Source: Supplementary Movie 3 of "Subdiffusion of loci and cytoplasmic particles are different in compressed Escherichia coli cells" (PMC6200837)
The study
The authors trap living Escherichia coli under a collapsible PDMS valve in a microfluidic chip, squeeze them, and track fluorescently tagged chromosomal loci or cytoplasmic particles shortly after pressure is applied.

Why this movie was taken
It is a locus-tracking recording at 20 psi, the highest pressure used. The cells are the Ori2 strain (derived from MG1655), in fast growth medium (M9 + glucose + casamino acids). GFP-parB marks the Ori2 locus, close to the replication origin; each tagged locus appears as a green spot. Single panel, 500 frames at 5 frames per second, 100 s in total. Imaging typically began about 10 s after pressure was applied. The first 5 frames are overlaid with a bright-field image of the same spot, taken before the fluorescence imaging, which shows the cell outlines; later frames are fluorescence only, so the loss of outlines is not a biological event. No scale bar or clock is visible in the frames seen.

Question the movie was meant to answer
How do the tagged loci behave over 100 s in cells compressed at 20 psi?

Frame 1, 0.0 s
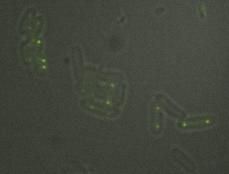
These are living E. coli pinned under a PDMS valve at 20 psi, each a rod whose folded chromosome fills much of a crowded, turgid cytoplasm. GFP-ParB binds and spreads around its target sequence inserted at Ori2, so each spot reports the neighbourhood of one or more origin-proximal DNA copies; unbound GFP-ParB gives the fainter haze through the cytoplasm. In rich medium, E. coli starts new replication rounds early, so cells usually carry several origins, and sister copies that lie together can appear as one spot. In unsqueezed cells, a locus jiggles subdiffusively, held back by its DNA chain and the viscoelastic cytoplasm and agitated by heat and metabolic activity. The experiment asks how compression alters that motion.

At this point the cells still read as rods, single or packed side by side in clusters. Two neighbouring rods each hold two well-separated foci toward opposite ends, so their origins have replicated and segregated. Foci are also visible in the clusters, with brighter haze in some cells. Several rods lack a clear spot, probably because of low GFP-ParB expression, defocus or poor viability. The outlines predate the fluorescence, so they cannot show deformation during tracking, and one frame says nothing yet about mobility.

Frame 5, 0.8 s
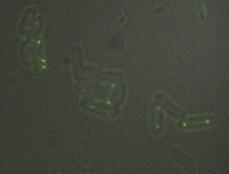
The origin regions hold their places over this 0.8 s: the foci in the two rods with segregated origins stay near opposite ends, and the close pair in the cluster beside them remains two distinct foci at the same spacing. That pair lies toward one end of what looks like a long, brightly hazed rod with a single bright focus at its other end. It is therefore probably two recently separated sister origins, although a boundary between just-divided daughters cannot be excluded.

This stability does not show that pressure has frozen the chromosome. In uncompressed E. coli, the Ori2 locus has a mean squared displacement of about 0.004 square micrometres over 10 s, with a scaling exponent near 0.4 for loci in general (PMC7522891). That implies only about 0.04 micrometres in a second, because each locus is tethered within the folded DNA and the surrounding cytoplasm pushes back elastically. Steps that small would be hard to see here, and the slight brightness changes, mostly in dim foci, are no larger than frame-to-frame flicker. What this interval does argue against is gross disruption: no focus disperses or drifts freely, so GFP-ParB remains concentrated at its DNA site under compression.

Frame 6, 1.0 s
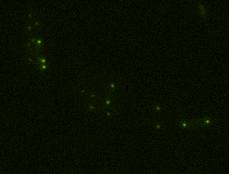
The origin regions keep their arrangement across this 0.2 s step: the two rods with segregated origins still hold one focus toward each end, and the close pair in the cluster keeps its spacing. The cells have not vanished; only the bright-field overlay has ended.

Without that background, GFP-ParB shows more of the chromosomes' organisation. Read against the outlines seen a moment earlier, many of the clustered rods also carry replicated, separated origins. The rod along the bottom of the middle cluster has a dim focus toward each end, the two brighter foci above it probably share another rod, and in the first cluster a dimly marked rod again has one focus near each end. The group of three dim foci at the end of that cluster appears to belong to two rods lying side by side. The close pair probably shares its long rod with the single bright focus at the opposite end, which gives that cell at least three origins, as overlapping replication in rich medium would produce. The dim foci probably reflect less GFP-ParB or a position out of focus.

The rod between the two segregated-origin rods still shows no focus, while an elongated cell near the field's edge shows only diffuse signal, perhaps unbound GFP-ParB or defocus. Mobility under pressure remains unresolved.

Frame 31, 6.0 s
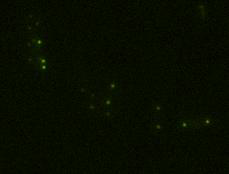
The origin regions stay confined over these 5 s: both segregated-origin rods keep a focus toward each end, and the close pair keeps its spacing, with neither merging nor further separation. No focus travels along its cell, and the cluster as a whole does not slide. A few dim foci in the clusters shift very slightly, but this is near what can be localised by eye at such low signal.

Confinement alone does not reveal a pressure effect. In uncompressed E. coli, locus mean squared displacement grows roughly as time to the power 0.4, so five times longer adds only about 40% to the typical displacement, because the DNA and cytoplasm keep pulling a locus back.

Several dim foci have faded, most clearly the lowest in the middle cluster. Photobleaching or slight defocus is the likeliest cause. Widespread GFP-ParB release from the DNA is less likely, since the surrounding cytoplasmic haze does not brighten.

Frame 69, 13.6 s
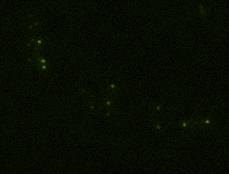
The origin regions remain caged around their own positions through another 7.6 s: both segregated-origin rods keep their two foci at the same separation, and the close pair neither merges nor spreads apart. At most, the brighter focus near the bottom of the middle cluster sits very slightly displaced, a nudge close to flicker that fits local jiggling on a tether. Sister origins in uncompressed E. coli take minutes to move apart, so the pair's constant spacing does not show that pressure has stopped segregation.

The clearer trend is gradual loss of GFP-ParB signal. The dimmest foci in both clusters approach background, and the diffuse cell near the field's edge fades too. Because a cell without foci also loses signal, photobleaching is probably the main cause, with defocus contributing in places; release from DNA would not explain that loss. The lowest middle-cluster focus, noted earlier as fading, persists at its site, so its GFP-ParB has not dispersed.

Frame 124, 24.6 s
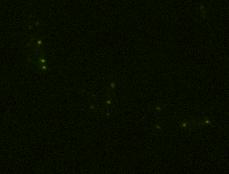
The origin regions still wobble around fixed home positions over another 11 s, as expected for DNA held in a folded chromosome, but the cells differ in how much. In the brighter segregated-origin rod, neither focus moves beyond a very slight shift the two share. In the dimmer rod, the upper focus eases sideways by nearly a tenth of the close pair's spacing and stays there for several seconds, and its partner does not follow. The middle cluster's upper two foci make similar excursions, out of step with each other. Such mismatch argues against the field simply drifting, and offsets that last for seconds are larger than localisation error, so these loci are probably jiggling independently on their DNA tethers. The close pair keeps its spacing, although its upper focus begins to edge sideways near the end.

The middle cluster's uppermost focus now looks dimmer and more spread out. Bleaching explains the dimming, and a small move out of focus could explain the blur; one blurred moment does not establish GFP-ParB release. The bright foci remain compact, so their complexes appear intact under compression, but without an unsqueezed comparison their reduced or normal mobility cannot be judged.

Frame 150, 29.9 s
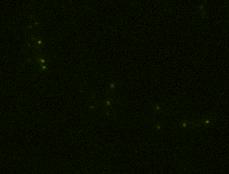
The origin regions stay caged for another 5 s, but one member of the close pair moves. Its upper focus slides sideways by about a fifteenth of the pair's spacing over these seconds while its partner stays put, so the pair tilts slightly without separating. One origin is probably wandering on its DNA tether, because a shift of the whole cell would have carried both.

Elsewhere the motion runs back and forth. The middle cluster's main focus swings sideways and returns, and the upper focus of the dimmer segregated-origin rod, displaced at 24.6 s, comes back toward its start while moving slightly away from its partner. Displacement of this kind is expected of a locus pulled home by its DNA tether and the viscoelastic cytoplasm. That rod's two foci read marginally farther apart, too little to call segregation. The brighter rod holds its spacing.

The uppermost middle-cluster focus looks more compact again, so its earlier blur was probably a brief move out of focus or noise, and its GFP-ParB stays bound. The cluster's lowest focus has lost about a quarter of its signal in these seconds, probably to bleaching and slight defocus, but it persists at its site.

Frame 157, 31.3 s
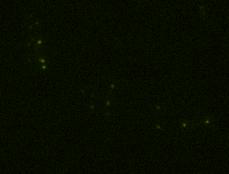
The origin regions remain caged over these 1.4 s, with no visible directed movement. Both segregated-origin rods keep their foci toward opposite ends and the close pair holds its spacing. The tiny offsets among the middle cluster's foci are no larger than the jitter from one moment to the next. An interval this short adds little: a tethered Ori2 locus in uncompressed E. coli would probably also move only about four hundredths of a micrometre (from values in PMC7522891), below what can be judged by eye here.

The lowest middle-cluster focus flickers in brightness but shows throughout at the same site, so GFP-ParB still marks that locus. The upper focus of the dimmer rod is dimmer but also wavers, so its dimming is better read as low photon counts or slight defocus on top of bleaching than as GFP-ParB leaving the DNA.

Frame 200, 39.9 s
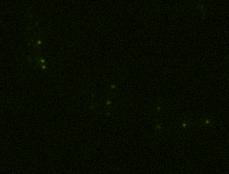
The origin regions remain locally confined through another 8.6 s. The brighter segregated-origin rod holds its spacing almost exactly and the close pair nearly so. In the dimmer rod, the upper focus edges back toward its partner by about a tenth of the pair's spacing, while the middle cluster's upper two foci also end slightly closer together. The rod focus has already moved out and back once, so this is better read as wandering on a DNA tether than as origins coming back together.

Dim foci are located less precisely, but that does not account for the difference between cells. These offsets persist for several seconds and exceed the localisation error of a few seconds' signal, and the bright foci of the close pair's cluster also wander, whereas those of the equally bright two-focus rod hardly move at all. Mobility therefore varies between cells squeezed under the same valve, perhaps with their physiological state or how tightly each is held.

The dim focus beside the middle cluster's main foci now approaches background, as do those at the end of the first cluster. Continued bleaching is the likeliest cause. The cluster's lowest focus still shows at its old site, so some GFP-ParB remains bound there.

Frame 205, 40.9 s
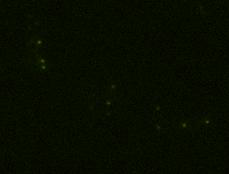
The origin regions stay caged over this single second, with no directed movement. The close pair and the brighter segregated-origin rod hold their spacing. In the dimmer such rod, the two foci sit very slightly farther apart and the upper one is nudged sideways, so its earlier inward shift has not continued. That supports wandering around a home position, or localisation error, over origins coming back together. A step of this size is within the moment-to-moment jitter of so dim a focus and says nothing about how strongly pressure restrains the DNA.

GFP-ParB also remains on its sites. The dimmer rod's lower focus reads as more compact, the middle cluster's lowest focus persists faintly, and weak signal again shows at the end of the first cluster. These dim complexes are therefore probably still bound, wavering in and out of detection as bleaching leaves few photons.

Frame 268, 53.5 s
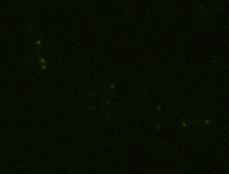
The origin regions remain caged over 12.6 s, but the middle cluster's main focus makes a clear excursion. It slides sideways by roughly a quarter of the close pair's spacing between about 41 and 49 s, then comes part of the way back. The focus above it does not follow and ends slightly displaced the same way only at the close of the interval. The first cluster's single bright focus also steps a little sideways near 46 s, and the dimmer rod's upper focus moves the opposite way and stays there. The close pair keeps its spacing, and the brighter segregated-origin rod is almost still. Separate loci moving at different moments and in different directions argue against field drift and fit chromosomes fluctuating on their own DNA tethers. The largest step is well beyond localisation error, and its partial return gives no sign of active transport.

The main focus also loses GFP-ParB signal somewhat faster than the one above it, which is now slightly the brighter of the two. Bleaching plus a slight move out of focus is the likeliest cause. Partial loss of GFP-ParB from this one site cannot be excluded, but a compact spot persists there, so the complex has not fully dispersed. The lowest focus is dim but still present.

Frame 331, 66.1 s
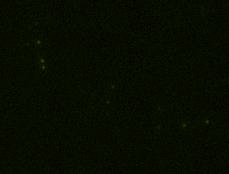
The origin regions remain caged through another 12.6 s, although the close pair shifts a little. Both of its foci edge sideways, first the lower and later the upper, and in the last few seconds the lower one also moves away from its partner, leaving the pair roughly a twelfth farther apart. That is too little to call segregation and fits two tethered sister origins fluctuating separately; slow partitioning could begin this way, but nothing here requires it. The brighter segregated-origin rod holds its spacing. The middle cluster's upper focus eases sideways over the first several seconds, by roughly a tenth of the close pair's spacing, then stays there while the focus below it barely moves sideways. One locus wandering on its own DNA tether explains this better than a sliding cell cluster.

That upper focus has also faded and no longer outshines the main one, which weakens the earlier suggestion of selective GFP-ParB loss from the main site; uneven bleaching and defocus suffice. In the dimmer rod, both foci waver in brightness but stay at their sites. The cluster's lowest focus drops in and out of the noise at its old site, so losing a spot for a moment need not mean losing its DNA-bound complex.

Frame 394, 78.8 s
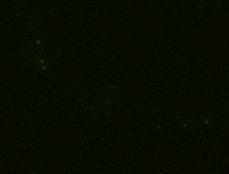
The origin regions remain caged over this 12.6 s, but the middle cluster's upper focus takes another excursion. Within about 3 s it moves further sideways, by about an eighth of the close pair's spacing, and over the following several seconds it drifts most of the way back. The dimmer rod's upper focus similarly steps sideways near 68 s and returns by about 77 s. A move followed by a return is what a tethered locus in a viscoelastic surrounding should show, and it argues against directed travel. The close pair keeps its slightly wider spacing without separating further, and the brighter segregated-origin rod is steady.

If the scaling known from uncompressed cells applied here, the typical locus displacement over 79 s would be only about 2.4 times that over 1 s. Long-lasting confinement is therefore ordinary for tethered DNA, and without a scale or unsqueezed control it cannot reveal how much pressure adds.

GFP-ParB signal keeps falling, and the middle cluster's main focus is now faint. In the dimmer rod, whichever focus looks brighter changes from moment to moment, and both stay at their old sites. Photon noise on bleached complexes explains this better than one origin losing its GFP-ParB, although slight defocus may contribute.

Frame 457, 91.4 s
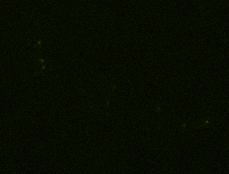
The origin regions remain caged over this 12.6 s, with two loci moving visibly farther than the rest. The single focus at the other end of the close pair's rod eases sideways by about a ninth of the pair's spacing, mostly between 83 and 90 s, which brings it back toward where it sat early in the recording. The middle cluster's main focus shifts by about a sixth of that spacing, away from the focus above it, between about 83 and 90 s. The close pair and the brighter segregated-origin rod barely move, so whole-field drift is unlikely, and both steps exceed localisation error once a few seconds of signal are combined. Each locus is probably wandering on its own DNA tether, and the first one's return shows that its home position has not changed.

In the dimmer rod, both foci remain at their old sites, with one or the other briefly sinking into the noise. GFP-ParB therefore still marks both origins, which supports photon noise on bleached complexes over loss from DNA. The middle cluster's two main foci are faint but can still be followed; its lowest focus shows in fewer than half of the moments.

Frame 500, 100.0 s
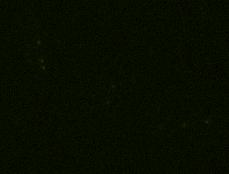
The origin regions finish the recording still caged. The close pair and the brighter segregated-origin rod keep their spacing to within the flicker. The single focus at the other end of the pair's rod drifts about halfway back from its recent sideways step, so that step was a wander on a DNA tether and not the start of travel.

GFP-ParB also remains at its sites. The two main middle-cluster foci are faint but distinct to the end. In the dimmer rod, both foci show in most of these moments at their old sites and sink toward the noise only at 100 s. This again favours bleaching and photon noise over unbinding.

Across 100 s at 20 psi, trackable origins neither segregate, merge nor disperse, although so short a recording could miss slow segregation. They are not equally mobile, however. Over about 10 s, the middle cluster's main foci typically move by a tenth of the close pair's spacing and the close pair's own foci by about a twentieth, while the brighter two-focus rod's foci move almost undetectably relative to each other. Compression alone therefore does not set how much a locus jiggles; the state of each cell probably matters too. Whether compression slows that jiggling needs comparison with unsqueezed cells.

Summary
These E. coli were imaged under a valve at 20 psi, with GFP-ParB bound at Ori2 marking origin-proximal DNA. Each locus is tethered within a folded chromosome and surrounded by crowded cytoplasm, so in uncompressed cells it jiggles subdiffusively around a home position. At 0 s, two isolated rods already held separated foci toward opposite ends, as did several clustered rods, and one long rod held a close pair at one end and probably a single focus at the other. All stayed near their starting sites through 100 s; none visibly segregated, merged or dispersed. Single loci made real local excursions, such as the close pair's upper focus (about 20–30 s), the middle cluster's main focus (41–49 s, about a quarter of the pair's spacing) and that cluster's upper focus (out and mostly back, 66–78 s). They moved at different times and in different directions, so field drift does not explain them, although a slow shared shift below a tenth of the pair's spacing is present. GFP-ParB signal fell throughout, by about four-fifths in the bright foci. Similar loss from diffuse haze and from a cell without clear foci points to photobleaching. The main foci stayed detectable at their sites almost to the end.

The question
This movie answers the question partly. At 20 psi the trackable loci stay confined for 100 s, with only local excursions and no transport along the cell. Over about 10 s, typical displacements range from almost undetectable in the brighter two-focus rod, through about a twentieth of the close pair's spacing in that pair, to about a tenth in the middle cluster. Comparing 39.9, 48.5 and 53.5 s shows one such excursion, and 0.0 with 100.0 s the lasting confinement. The movie does not show whether pressure slows the loci or changes the type of motion, because tethered loci in uncompressed cells are also confined: Ori2 there moves only about 0.06 micrometres in 10 s (from PMC7522891). That needs a scale, many cells and unsqueezed controls. Imaging typically began about 10 s after pressure, so the immediate response is probably missed.

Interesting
1. The brighter two-focus rod's origins are almost still, while equally bright foci in the first cluster wander, so poor localisation is not the reason. In the companion five-hour recording of the same field at lower pressure, this rod neither lengthened noticeably nor divided, whereas both clusters grew and divided. Depleting ATP suppresses locus motion in other work (reviewed in PMC8146307), so low metabolic activity is one candidate; tighter pinning is another. The dimmer two-focus rod also did not divide, yet its loci move, so the link is weak. The difference in mobility is clear, its cause a guess. An ATP or membrane-potential reporter, read alongside locus tracking, would test it.

2. The close pair tilts and slightly widens. Its upper focus moves sideways, mostly at about 20–30 s and again at about 60–66 s, and the spacing grows by about a tenth, mainly around 65–68 s. It could be independent jiggling, cell rolling or the start of slow partitioning; the change is measurable, its meaning uncertain. Longer tracking against a membrane or nucleoid marker would separate these.

3. Origin counts differ. Most rods with foci show one per end, although rich medium favours overlapping replication, while the long rod probably holds at least three. Sister origins may lie unresolved within a spot, or cells may be at different cycle stages; some rods show no focus at all, through low expression or defocus. The assignment to one long rod is fairly likely but not certain, as it could be two just-divided daughters. Super-resolution imaging with membrane and replisome markers would test it.

